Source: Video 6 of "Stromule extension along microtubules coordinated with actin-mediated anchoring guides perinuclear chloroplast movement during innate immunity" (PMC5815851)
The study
The authors use live confocal microscopy of Nicotiana benthamiana leaf epidermal pavement cells to examine stromules, the thin stroma-filled tubes that emanate from chloroplasts, and how they relate to the cell's microtubules and actin filaments, both in ordinary conditions and during an immune response.

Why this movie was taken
Earlier work had suggested that actin has a role in stromule shape and chloroplast movement, so the authors filmed both together. Transgenic plants express NRIP1-Cerulean, which marks chloroplast stroma and stromules (cyan); Lifeact-TagRFP, also expressed in these plants, labels actin filaments (magenta). Chloroplast bodies also look pinkish-white inside; the caption does not say what this signal is. No drug or immune trigger is mentioned for this movie. Single panel; 60 time points, one every 18 s, with a printed clock running from 0.00 to 17.90 min. Scale bar 10 µm. The file repeats frames, so some consecutive frames are identical.

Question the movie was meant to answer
How are stromules and actin filaments positioned relative to each other over time, including when stromules change length or shape?

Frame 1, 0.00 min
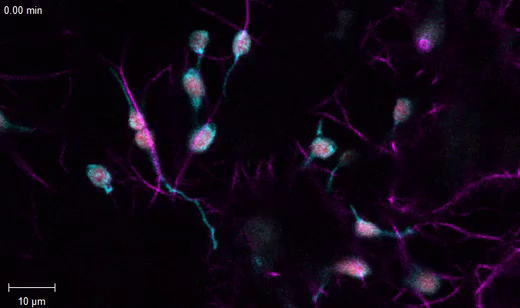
Chloroplasts in these leaf pavement cells sit in a thin layer of cytoplasm pressed against the wall by the large vacuole, and many have extended stromules, tubes of envelope membrane filled with stroma. NRIP1-Cerulean fills the stroma, so it outlines both bodies and tubes; the separate signal inside the bodies is probably chlorophyll autofluorescence. Lifeact-TagRFP marks the actin filaments and bundles that, with myosin, drive streaming and help position plant organelles. Other work suggests that microtubules can guide stromule extension while actin anchors or moves the plastid, but microtubules are unlabelled here. The movie asks whether stromules run along actin, touch it at points, or change shape independently of it.

Without a stated immune trigger, the cell already has many stromules, some chloroplasts bearing two. Two adjoining chloroplasts lie against a thick actin bundle; a stromule follows it on one side, while on the other a kinked stromule reaches about 25 µm from its body, first along the bundle and then well past it, with little actin resolved along its outer stretch. In the close-up, one stromule crosses a filament and its tip meets the end of another. Contact is therefore varied, from alignment to crossing, but one frame cannot show whether any of it is attachment or chance overlap in a crowded cortex.

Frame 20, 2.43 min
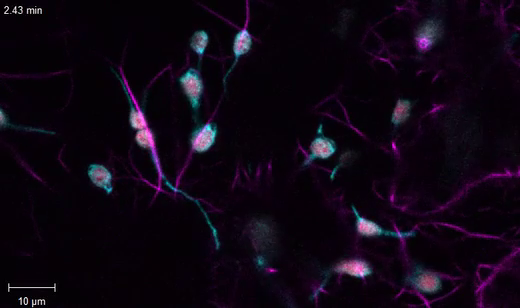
Stromules remodel individually while the chloroplast bodies barely move, so tube length is changing without the whole plastid travelling. At the left edge, a stromule lengthens steadily by nearly 5 µm, straight ahead. Only a very faint Lifeact trace lies just ahead of its tip at the start, and no distinct filament or bundle. A bundle-like actin track therefore seems unnecessary for extension; an unlabelled microtubule could guide it, as reported elsewhere, but fine actin near the detection limit remains possible.

Next to the chloroplast bearing two stromules, a neighbour's stromule holds its length at first, then shortens by about 2 µm in a single 18 s step at the end of the interval. The tube still crosses the end of an actin filament, with its tip now a short way beyond. Its body lies out of focus, so tilting out of the plane could contribute.

The two adjoining chloroplasts remain against their persistent actin bundle, consistent with anchoring there. Their long stromule keeps its reach but loses some small kinks, probably through slight tension or sideways relaxation, and still bends where it passes the crossing filaments. Finer actin elsewhere rearranges modestly.

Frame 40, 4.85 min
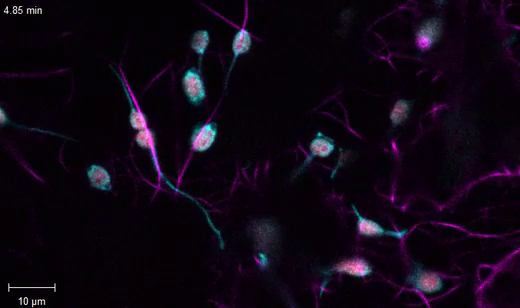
Stromules retract to actin here as well as extend past it. The lower chloroplast's stromule, which had reached past a small actin focus, pulls back about 3 µm within one 18 s step, between 3.03 and 3.34 min, and its tip stops at that focus. It holds there for about a minute, then extends 1–2 µm across it. Another stromule, further right, shortens by about 2 µm and its tip holds where it meets an actin filament. Two retractions halting at actin fit anchoring points that limit recoil, though overlap in one plane is not proof of attachment.

Length is also controlled locally, even on one plastid. On the chloroplast bearing two, the upper stromule shrinks to a stub early; the lower then extends by about 4 µm, fading as it goes. Stroma may be redistributed between them, but tilting out of focus could contribute.

The left-edge stromule advances another 4–5 µm, passing the end of a short actin filament without pausing. A broad, tapered protrusion between two neighbouring chloroplasts withdraws late in the interval and its body rounds up, suggesting that stroma and envelope return to the body. The paired chloroplasts stay on their bundle.

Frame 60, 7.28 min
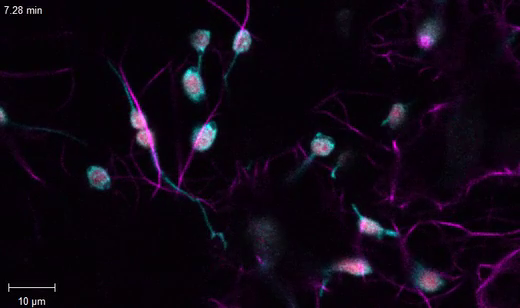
The longest stromule is now changing shape rather than reach. Its outer part, which had been smoothing, progressively develops sharp kinks and, from about 6.7 min, a small hook or short side branch near the tip, while the end stays nearly in place and the paired bodies remain on their actin bundle. Angular bends suggest that the tube is held or pulled at discrete points. Only faint Lifeact signal lies beside the kink and just ahead of the tip, so weak actin contact is possible. Microtubules, endoplasmic reticulum or buckling of slack membrane are also plausible; in Arabidopsis, hooked stromules can follow rearranging endoplasmic reticulum (PMC10726010).

Elsewhere, a stromule whose tip lay on an actin junction retracts by about 1–1.5 µm early on, then holds just short of it. Contact with actin therefore does not always prevent retraction, which tempers the earlier anchoring idea. The left-edge stromule adds only about 2–3 µm, so its extension is slowing.

A chloroplast that had looked smooth pushes out a short stroma-filled protrusion late in the interval, possibly a new stromule, although a focus shift could also reveal one.

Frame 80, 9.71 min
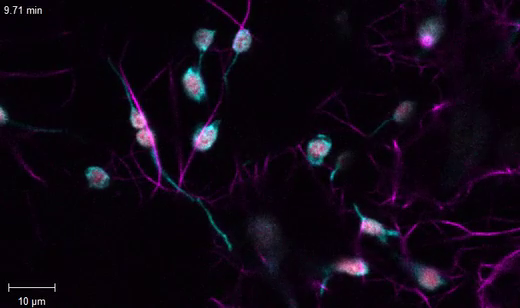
Stromules both grow and collapse here, and their tips seem to be held and let go. The short protrusion noted last time was a new stromule: its tip first extends quickly, then creeps toward the end of an actin filament, coming within about 1 µm by 8.8–9.1 min and meeting it by 9.4. Meanwhile the chloroplast body shifts roughly 1 µm away and the tube thins, reaching about 6 µm. A tip that stays at the filament end while the body moves off supports anchoring at actin, though a microtubule could have guided the approach.

The lower stromule of the chloroplast that once bore two keeps its 6–7 µm reach until 9.10 min, then is gone 18 s later, leaving a stroma-filled bulge at its base. That suggests rapid retraction after losing a hold, with stroma returning to the body.

The longest stromule loses its hook within one 18 s step, by 7.58 min, and straightens, so those kinks were transient slack or brief contacts, not lasting anchors. The left-edge stromule stops growing: its outermost part fades but keeps its reach, while an actin filament now comes into line with its middle stretch.

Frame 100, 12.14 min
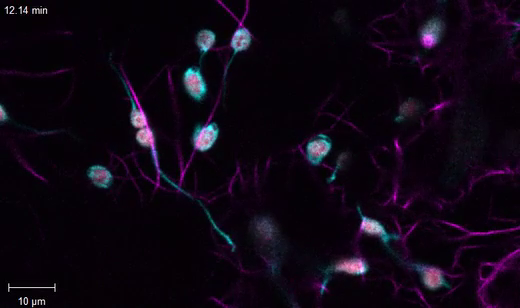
Actin contact now looks like a reversible hold. The new stromule stays at an actin filament end until about 10.0 min while its body moves further away, then leaves that end by 10.3 min, curves and shortens gradually. It still keeps several micrometres until 11.53 min, and collapses to a stub only in the next 18 s. Leaving actin therefore began the retraction, but the final recoil came over a minute later, so something else may have held the tube in between. Its body also dims as it leaves focus, so part of the apparent loss could be tilt.

Another stromule does the opposite: it straightens its outer kink and gains roughly 3 µm beside an actin filament, its tip growing faint. Actin could guide or steady this extension, but an unlabelled microtubule could do the same. The left-edge stromule now bends onto a clearly resolved actin filament along its middle stretch, as if held sideways there.

Between two chloroplasts at lower right, a stroma-filled protrusion lengthens and by 10.3 min bridges most of the gap. Proximity alone does not show fusion or stroma exchange. The adjoining pair and its longest stromule hold position.

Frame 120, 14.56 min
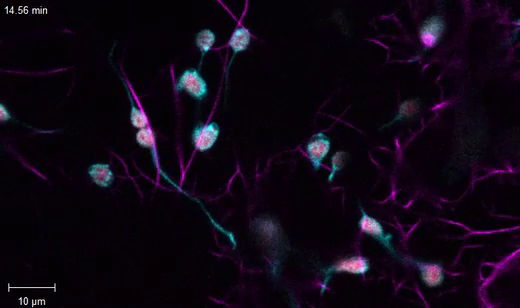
Stromules keep growing and collapsing separately, and a plastid that has withdrawn its tube can make another. The dim chloroplast left with a stub, apparently the one whose stromule recoiled last interval, extends again from about 13.3 min to roughly 5 µm. Its body stays dim throughout, so refocusing alone is unlikely to explain this. The new tube shows no clear actin along it.

Actin contact is now made by short protrusions as well as long tubes. A smooth chloroplast pushes out a short, broad protrusion from about 13.05 min that reaches a neighbouring actin bundle by 13.35 and is still against it at 14.56, its end turning along the bundle. The left-edge stromule loses roughly 3–4 µm of its faint outer part by 13.4 min, then keeps its tip while its remaining outer stretch lies on an actin filament, so retraction may have stopped at actin; focus could explain some of the loss.

At lower right, a side branch pointing toward branched actin shortens to a nub while its parent protrusion still spans most of the gap, so branches can retract independently. The adjoining pair's upper stromule gains about 2–3 µm past the end of its bundle, where microtubules or unresolved actin could guide it.

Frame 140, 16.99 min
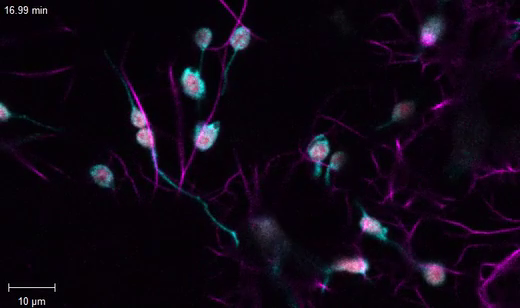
Stromules can now be seen extending, holding and recoiling within two minutes. The dim chloroplast's regrown stromule reaches the same filament end that its first stromule had met; its tip stays there from about 15.8 to 16.7 min, then falls back about 3 µm in a single 18 s step. A second visit to one filament end makes chance overlap less likely and suggests a short-lived hold, or a persistent track leading there.

The chloroplast at the upper actin crossing keeps its stromule beside the descending bundle until 16.38 min; 18 s later the tube is roughly 3–4 µm shorter and its tip lies against the bundle, so alignment did not prevent retraction, but actin may have stopped it. The left-edge stromule, bent onto its filament until about 16.4 min, lifts off and straightens, consistent with losing a sideways hold. The short protrusion at the neighbouring bundle leaves it and shrinks to a blunt bulge.

Of the close pair nearby, the brighter chloroplast converts its basal bulge into a stromule about 3 µm long across a filament, while a thin process on its opposite side appears and withdraws. Polarity is therefore set locally. At lower right, the bridging protrusion thins as stroma collects near its base. The longest stromule keeps its reach.

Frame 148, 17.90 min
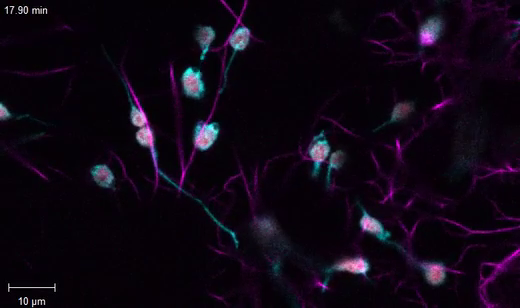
A stromule recoils abruptly here, as a stretched tube would on losing its distal hold. The upper chloroplast's stromule reaches its neighbour's edge, with a faint continuation beyond it at first, perhaps the same tube passing behind. That far end is lost by 17.29 min, while the rest stays thin and straight until 17.60. Within the next 18 s the tube becomes a thick, beaded stub about 2–3 µm long. Stroma and envelope probably bunched up as tension fell. No actin is resolved at the lost end, so a microtubule or another contact may have held it; in Arabidopsis, stromules recoil quickly when a link to the endoplasmic reticulum breaks (PMC10726010).

The neighbouring stromule keeps its tip against the descending actin bundle, consistent with a hold there. The longest stromule smooths its bends without losing reach. The left-edge tube, now clear of its filament, shortens by about 2 µm, possibly partly through focus.

Across the movie, actin fits best as an intermittent anchor for bodies and some tips, not a required track; untagged microtubules remain plausible guides.

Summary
Stromules are stroma-filled envelope tubes that chloroplasts extend and withdraw. Actin bundles run beside many chloroplast bodies, which barely move while their tubes remodel one by one. From 0.00 to 4.85 min, the left-edge stromule grew by about 9 µm with at most a faint actin trace ahead of it; from about 9.7 min an actin filament lay along its middle, it lost its outer part by 13.4, and it lifted off the filament at about 16.7–17.0. At 3.03–3.34 min the lower chloroplast's stromule pulled back about 3 µm in 18 s and stopped at an actin focus. The chloroplast bearing two withdrew one tube while extending the other, so length is controlled locally. A new stromule met an actin filament end by 9.4 min, left it by 10.3 and collapsed to a stub by 11.83. The same plastid regrew a tube from about 13.3 min that held at the same filament end at 15.8–16.7, then recoiled about 3 µm in 18 s. The adjoining pair stayed on its bundle throughout, while its longest stromule lost most kinks and its outer part swung several micrometres sideways. Between 17.60 and 17.90 min, a thin, straight stromule collapsed into a beaded stub. Growth is probably guided by microtubules, unlabelled here, with actin giving reversible holds; focus drift may explain some losses.

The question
Partly answered. Stromules are positioned variably: along bundles (the adjoining pair, every frame shown), with tips at filament ends or junctions (9.71 and 16.38 min), crossing filaments (0.00 min), or away from distinct actin (left edge, 2.43 min). Extension therefore seems to need no bundle-like actin track. Several retractions stopped at actin (3.34 min, lower chloroplast; 4.25 min, further right; 16.69 min, upper crossing), and some tips shortened after leaving it (10.32 and 16.99 min), consistent with reversible anchoring. Against a simple rule, one tip retracted from an actin junction (7.28 min), one tube kept part of its length for over a minute after leaving actin (11.53 min), and one recoiled with no actin resolved at its lost end (17.90 min). Chloroplast bodies keep the steadiest contacts. Overlap in one plane cannot prove attachment; that needs actin disruption, labelled microtubules and endoplasmic reticulum, and depth information.

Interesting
1. The lower chloroplast's stromule recoils to a small actin focus at 3.34 min, holds there, then lies across it from 4.85 to 17.90 min with its tip about 2 µm beyond, far longer than other contacts. It may be a specialised anchor. Confidence is moderate to high for persistence, low for attachment. Severing the focus by laser, or applying latrunculin or cytochalasin, should release the tube if it is one.

2. The right-hand chloroplast that withdrew its stromule regrew one toward the same actin filament end (9.71 and 16.38 min). The envelope may retain a preferred exit site, a nearby microtubule may persist as a track, or the filament end may capture tips. Confidence is moderate, as the body was partly out of focus. Three-dimensional imaging with labelled microtubules, before and after depolymerising them or the actin, would separate these.

3. An upper-right plastid-like body carries a compact Lifeact signal, ring-like at 0.00 min and a patch later. It could be plastid-associated actin or an unrelated structure overlapping it; confidence is low. Depth stacks, a second actin marker and silencing of CHUP1, which links chloroplasts to actin in other work, would test this.

